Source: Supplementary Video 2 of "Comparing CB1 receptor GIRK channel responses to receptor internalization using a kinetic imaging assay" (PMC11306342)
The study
The authors use live AtT20 mouse pituitary cells stably expressing human CB1 cannabinoid receptor tagged at its N-terminus with super-ecliptic pHluorin (SEP), and compare cannabinoid-evoked GIRK channel responses with receptor internalization.

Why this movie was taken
It accompanies the agonist/antagonist test of the imaging assay. Labels identify three cells: control (left), 1 µM WIN55,212-2, a cannabinoid agonist (middle), and 1 µM SR141716, a CB1 inverse agonist/antagonist, plus 1 µM WIN55,212-2 (right). SEP is a green fluorescent protein that is bright at the neutral pH outside the cell and dimmer in acidic compartments; intensity is shown in false colour (Fire scale, dark blue low to yellow-white high). Each image is a maximum projection of 20 sections 1 µm apart, 40×, 28 °C, aligned and background-subtracted. Images were taken every 5 min from −5 min, compound at time 0, to 30 min; the printed clock appears to be hours:minutes and the file may loop. Scale bar 10 µm. The graph above is quantification, not image data.

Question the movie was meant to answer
Does SEP-CB1 fluorescence change over time under each treatment, and where in the cell?

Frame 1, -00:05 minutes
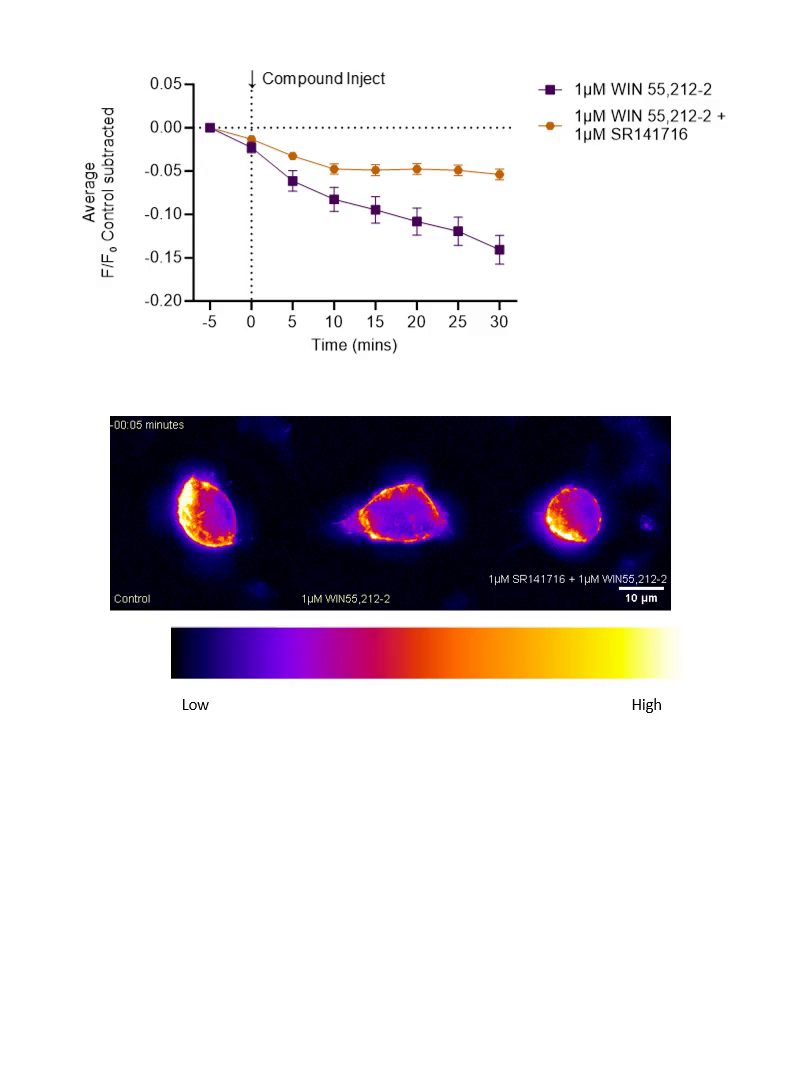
Before any drug is added, these AtT20 pituitary cells hold much of their visible CB1 receptor at the plasma membrane. SEP sits on the receptor's extracellular N-terminus, so it shines in the neutral medium and dims once a receptor enters an acidifying endosome. In all three cells SEP-CB1 outlines the cell edge, with a much weaker signal across the middle. That central signal probably combines membrane above and below the nucleus with some receptor in near-neutral internal compartments, since the projection collapses the whole depth. The rim is patchy: receptor is concentrated along one side of the control and SR141716 cells, and is more evenly distributed in the WIN cell, whose tapered ends carry less. Membrane folds or local clustering could explain this.

CB1 is a Gi/o-coupled receptor; in these cells its Gβγ subunits open GIRK channels. In other work, sustained agonist leads to receptor phosphorylation by GRKs, β-arrestin binding and, typically, clathrin-mediated endocytosis. The experiment asks whether WIN55,212-2 drives that removal, seen as rim dimming, and whether SR141716, which competes for the same binding site, prevents it. The untreated control should reveal bleaching and constitutive receptor turnover. This frame is the baseline for each cell, so their differences cannot yet be drug effects.

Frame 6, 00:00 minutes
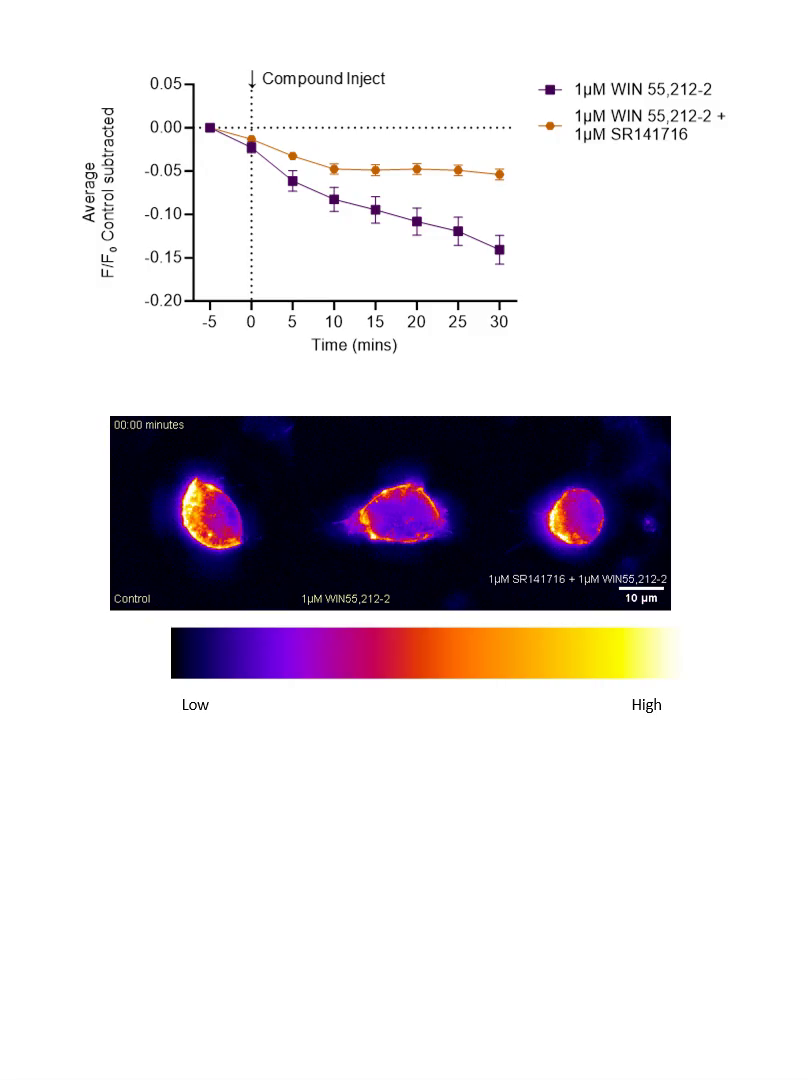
The receptor population has changed little by the moment of compound addition: CB1 still sits mainly at the plasma membrane in all three cells, and the WIN cell keeps a continuous rim around a weaker centre. Any agonist has had essentially no time to act. GIRK opening through Gβγ can follow CB1 activation within seconds, but endocytosis and endosomal acidification usually take minutes.

The small changes show how much these cells vary without treatment. The control cell shifts its outline slightly, and the SR141716 cell's brightest receptor patch now lies more along one flank, with less signal along its lower edge. Cell movement or membrane ruffling probably explains this better than receptor loss, although a small focus change could contribute. The graph's averages already sit about 0.01–0.02 below control in both treated groups, so a dip this small later on could not be confidently attributed to internalization.

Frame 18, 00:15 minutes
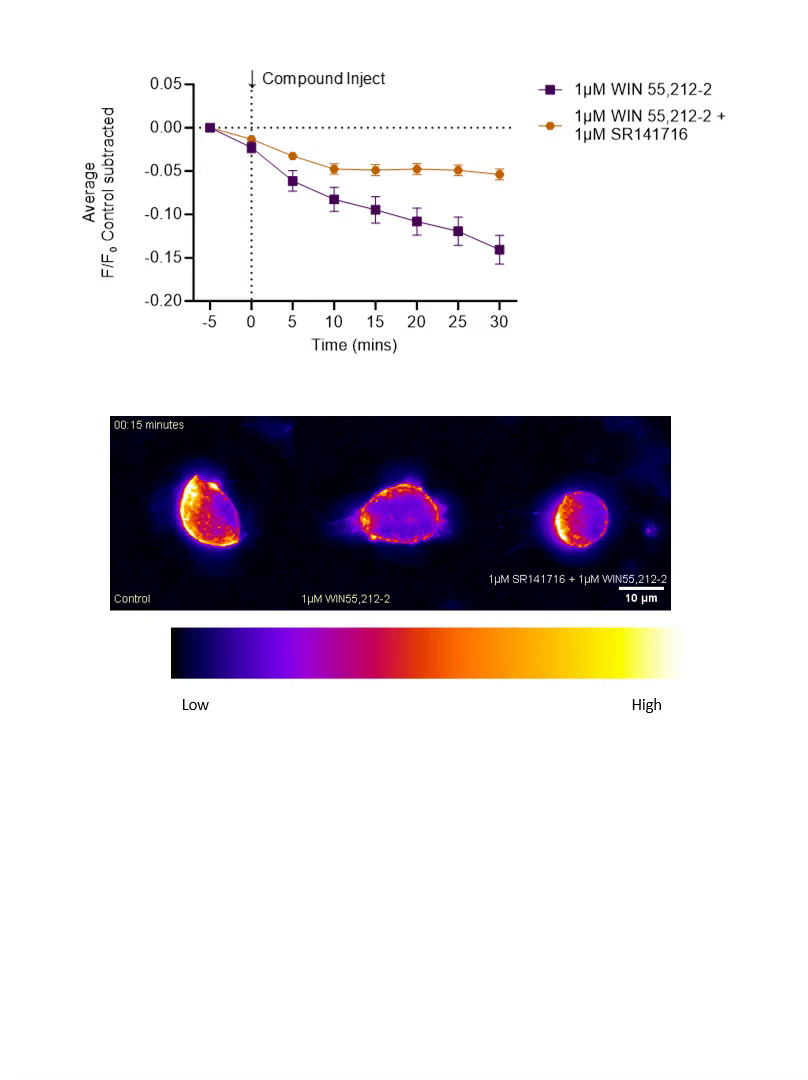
The WIN55,212-2 cell is now probably losing surface CB1 through agonist-driven endocytosis, though modestly. In the 15 minutes since addition its total SEP-CB1 signal falls about 7%, against 3% in the control, and its receptor rim dims by about a tenth and looks somewhat more beaded. The lower edge and the corner near the long taper lose most, while the outline persists. Its upper membrane rounds slightly, but the cell's area falls by only 2–3%, so shrinkage is an unlikely cause. No bright internal puncta accumulate, as expected if internalized SEP-CB1 enters acidifying endosomes, but single vesicles may simply be unresolved. Beading could reflect receptor gathering in clathrin-coated pits, which this movie cannot identify.

The control and SR141716 cells keep strong receptor-rich flanks, but the SR141716 cell's lower edge dims and its total signal falls about 9%, as much as in the WIN cell. This pair of cells therefore does not show protection. Some uptake despite the antagonist, or a tilting of the steep flank that the projection records as dimming, could explain it. The averages do support partial protection: WIN falls to about −0.095, fastest in the first five minutes, whereas the combination levels off near −0.05 from 10 minutes. SR141716 probably limits WIN's access to CB1; its remaining dip could mean incomplete competition or a treatment-related offset.

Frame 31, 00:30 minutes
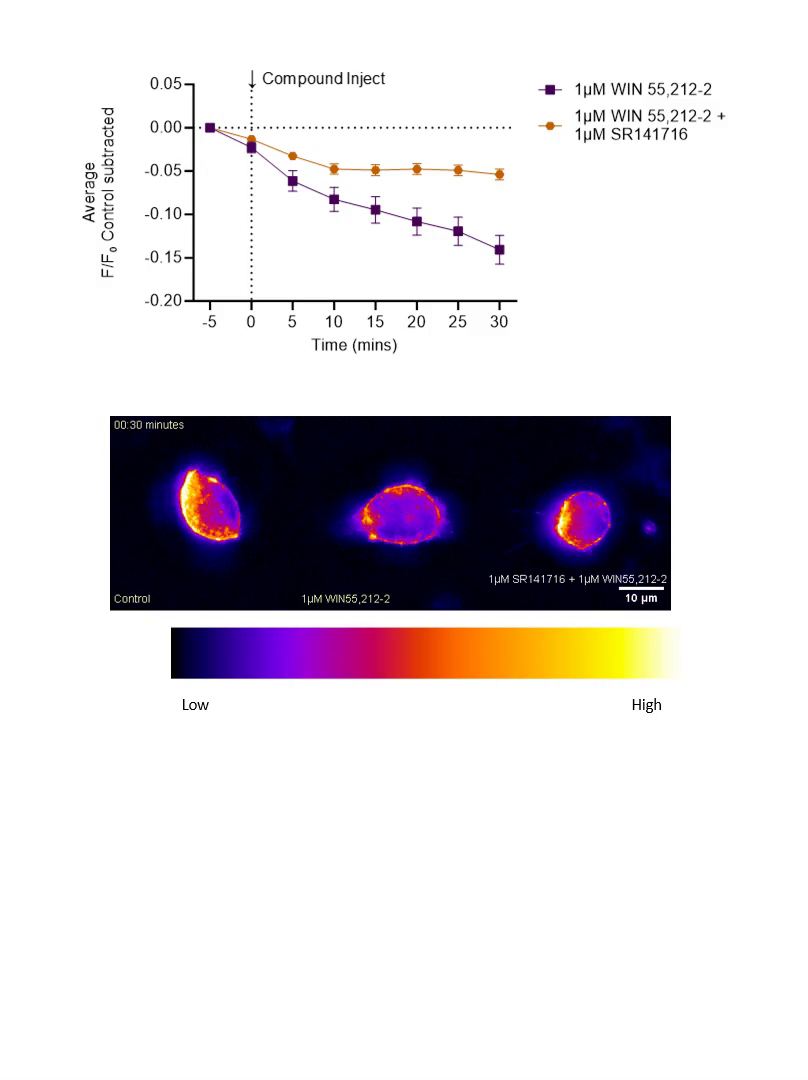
The agonist-treated cells are still losing surface CB1 at 30 minutes, so endocytosis probably still outpaces recycling and new delivery. The WIN average falls from about −0.095 to −0.14 without a plateau, while the SR141716 combination stays near −0.05, roughly doubling the gap and strengthening the case that SR141716 limits receptor removal. The pictured WIN cell follows in part: its rim loses about another 7%, most clearly on the side between the top and the long taper, which dims by nearly a third, yet the outline stays largely complete and no bright internal pool builds up. Its taper also dims, and the thin process at its end is lost by 25 minutes, so some local loss reflects retraction. SEP dimming may understate internalization, because receptors in mildly acidic endosomes still glow somewhat.

Bright spots near this cell's tapered end persist from 15 minutes, which weakens my earlier coated-pit suggestion. In other cells such pits last about a minute (PMC2731173), so membrane folds or stable clusters are likelier, although repeated pit formation at one site remains possible.

The control keeps its receptor-rich flank. The SR141716 cell's bright membrane lies along the lower edge at 20 minutes, breaks into patches at 25 and lies along the flank again at 30. Its total ends only about 2% lower than at 15 minutes, so this is probably mostly membrane reshaping.

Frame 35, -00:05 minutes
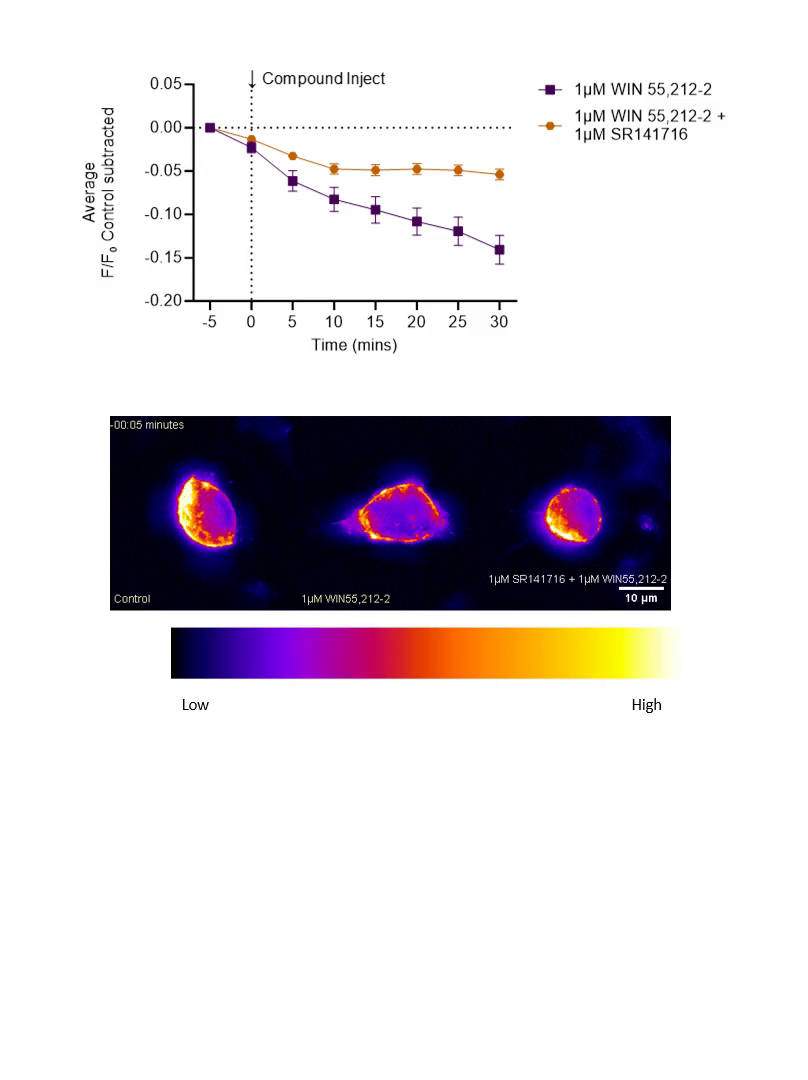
The receptors have not returned to the surface: the clock is back at −00:05, so the movie has looped to the untreated cells and the brighter rim is not recycling or washout. Setting this baseline against 30 minutes shows the net change in each cell.

The WIN55,212-2 cell starts with a brighter rim, especially along its lower edge and on the side between the top and its long taper. By 30 minutes the whole cell has lost about 11% of its SEP-CB1 signal and the rim about 18%, without gaining a bright internal pool. This fits modest CB1 endocytosis into acidifying compartments. The cell also begins more angular and ends rounder, with a shorter taper about half as bright, so membrane reshaping may contribute to the dimming.

The control keeps its receptor-rich flank and loses only about 3% overall. The SR141716 cell loses about 12%, mainly from its brightest membrane and lower edge, while shifting and reshaping. It therefore dims as much as the WIN cell, and protection by the antagonist rests on the averages, not on these cells.

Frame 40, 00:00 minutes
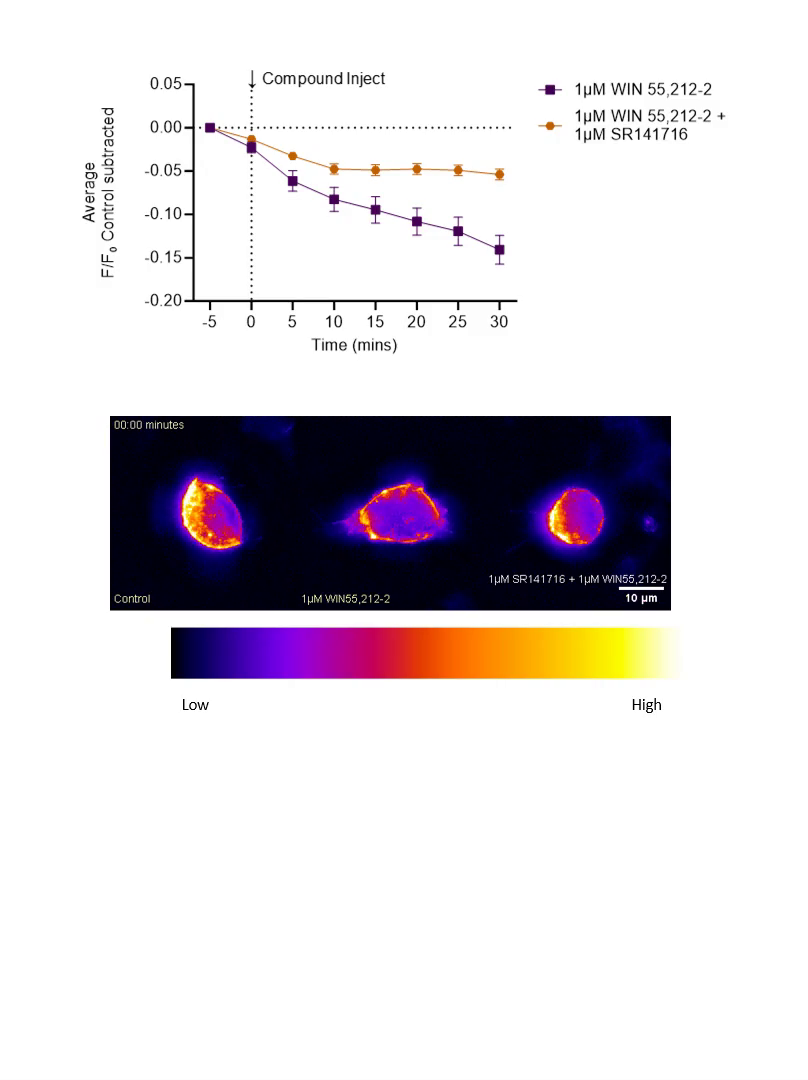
The cells are replaying the five minutes up to compound addition, so this is not a second response. Surface CB1 is already being redistributed before the agonist has had time to drive much endocytosis. The SR141716 cell's receptor-rich membrane shifts from its lower edge to one flank, and the control cell's outline moves slightly while keeping its bright side. Membrane ruffling or small cell movements probably cause this, although a focus change could contribute.

The WIN55,212-2 cell's rim stays continuous and its lower edge dims by only about 3%, a small part of the loss already seen over the full course, so most of that loss follows addition. In the SR141716 cell, by contrast, more than half of the lower-edge dimming precedes any likely drug effect.

The averages lose about 0.02 (WIN) and 0.013 (combination) here, roughly a sixth and a quarter of their final drops. Discounting that leaves about −0.12 against −0.04, so antagonist protection still holds in the averages.

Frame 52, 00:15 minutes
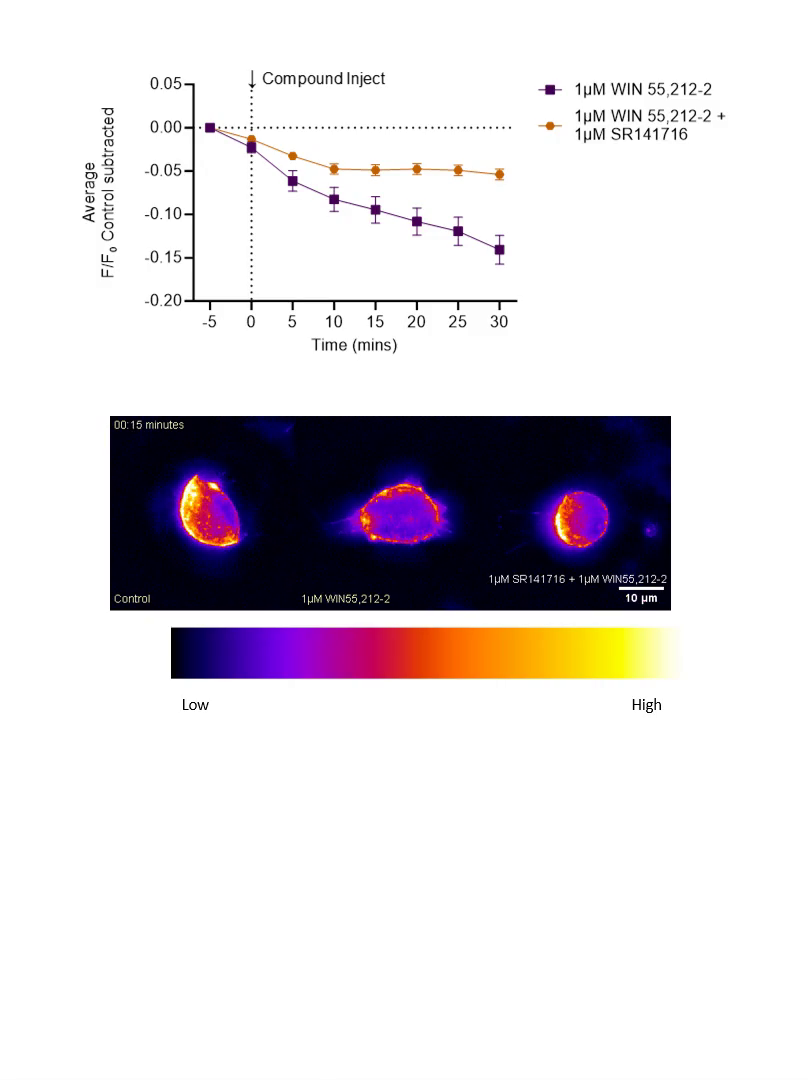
The WIN55,212-2 cell is again losing surface CB1 in the replay, so this is the same response rather than a new dose. Its lower edge loses most of its brightness within the first five minutes, and the rim then dims more slowly and looks more beaded from 10 minutes, as the angular upper membrane rounds into a dome. That reshaping may contribute to the dimming alongside endocytosis.

The averages separate the processes better. WIN's loss quickens from about 0.02 in the five minutes before addition to 0.04 in the five after, then slows to 0.02 and 0.01, perhaps as recycling begins to offset uptake or fewer receptors remain readily available. The combination loses 0.015–0.02 per interval until 10 minutes, close to its pre-drug pace, then stops. Its dip could thus be partly baseline drift rather than incomplete blockade.

The control and SR141716 cells retain their receptor-rich flanks despite small shifts in their outlines, but the SR141716 cell's total signal falls about 9% from time 0, against 3% in the control, so its bright flank does not mean that no signal was lost.

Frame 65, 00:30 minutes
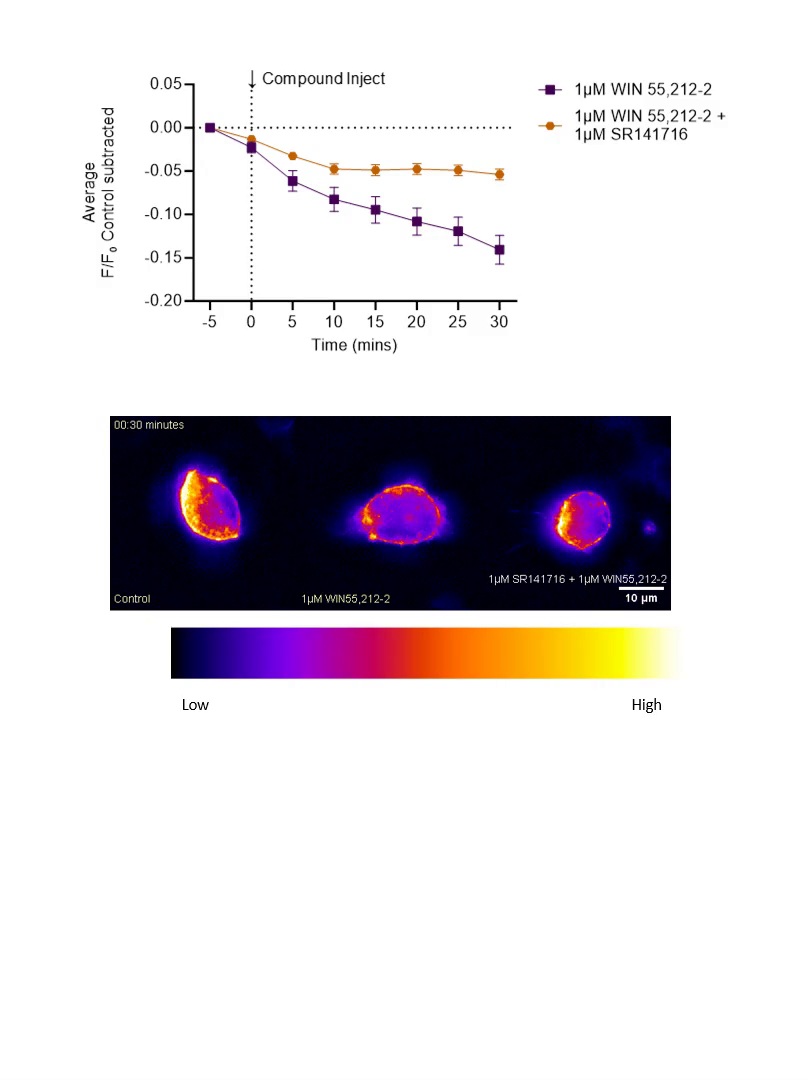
The agonist-treated cells keep losing surface CB1 through the second half of the exposure, so WIN55,212-2 is still driving net endocytosis. Their average falls by about 0.013, 0.012 and then 0.02 per five minutes. Because the loss does not keep slowing, my suggestion that recycling or a shrinking receptor supply was braking it is weaker, though the last step is close to the error bars. The combination stays flat until a slight final dip, so any baseline drift in it must have largely settled by 10 minutes.

The pictured WIN cell keeps a thin, mostly complete rim, while its middle brightens by about a tenth at 25–30 minutes. One small central patch has held the same place since before treatment, but a patch near the taper base and fine speckle below the upper membrane are new. The new signal could be receptors in endosomes that are not fully acidic, but membrane above or below the nucleus would look the same in projection.

The SR141716 cell's receptor-rich membrane is continuous along the lower edge at 20 minutes, breaks into patches at 25 as the outline deforms, and lies along the flank again by 30. That local, reversible change suggests membrane reshaping more than steady uptake. The control changes little.

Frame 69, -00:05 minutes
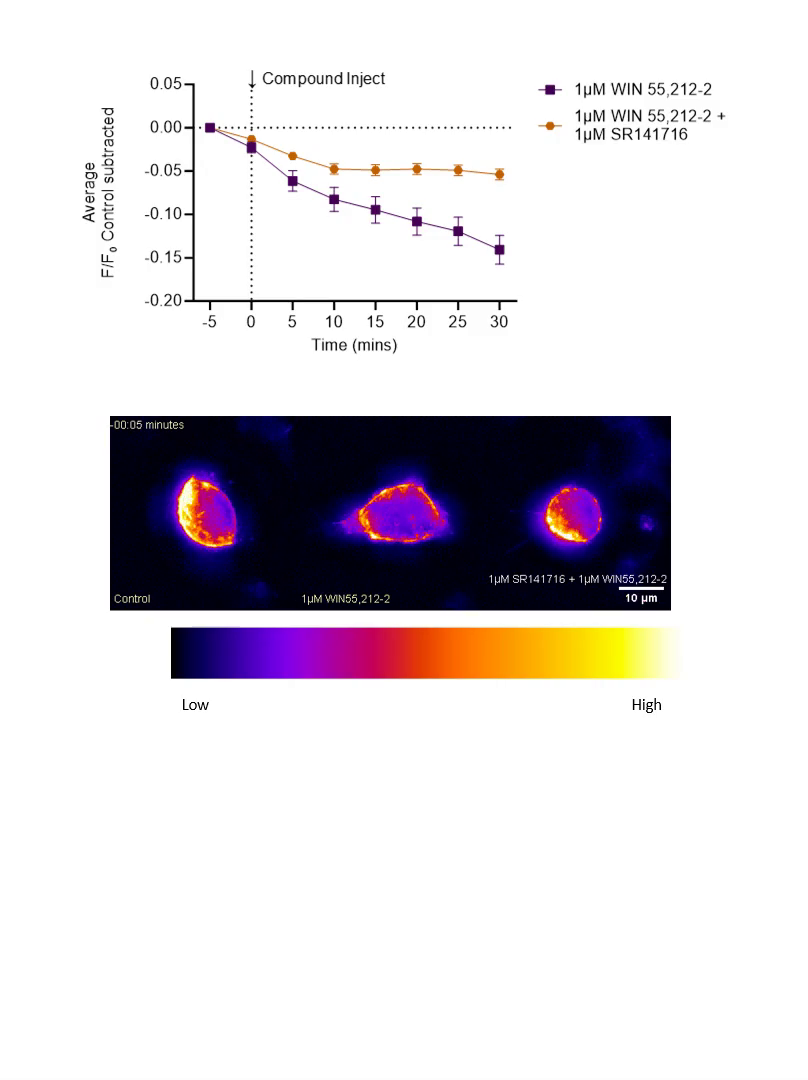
The cells are back at their untreated baseline because the movie has looped a second time, so the brighter rims do not mean CB1 has recycled to the surface.

Compared directly with 30 minutes, the control's receptor-rich flank starts somewhat brighter, and the whole cell ends about 3% dimmer. Bleaching, constitutive endocytosis or a small change in cell position could explain this loss without agonist. Some dimming in the WIN55,212-2 cell may have the same cause, but its loss is more than three times larger. The control-subtracted averages remain the better measure of drug-driven internalization.

The WIN cell's membrane is already bright beside its long taper and at the lower corner, close to where bright spots stand out at 30 minutes. Those spots are therefore probably pre-existing folds or receptor-rich membrane that remains as the neighbouring rim dims, which further weakens the coated-pit idea. Its centre is slightly dimmer and more even here, so some late central signal could still be endosomes, though projected membrane remains possible.

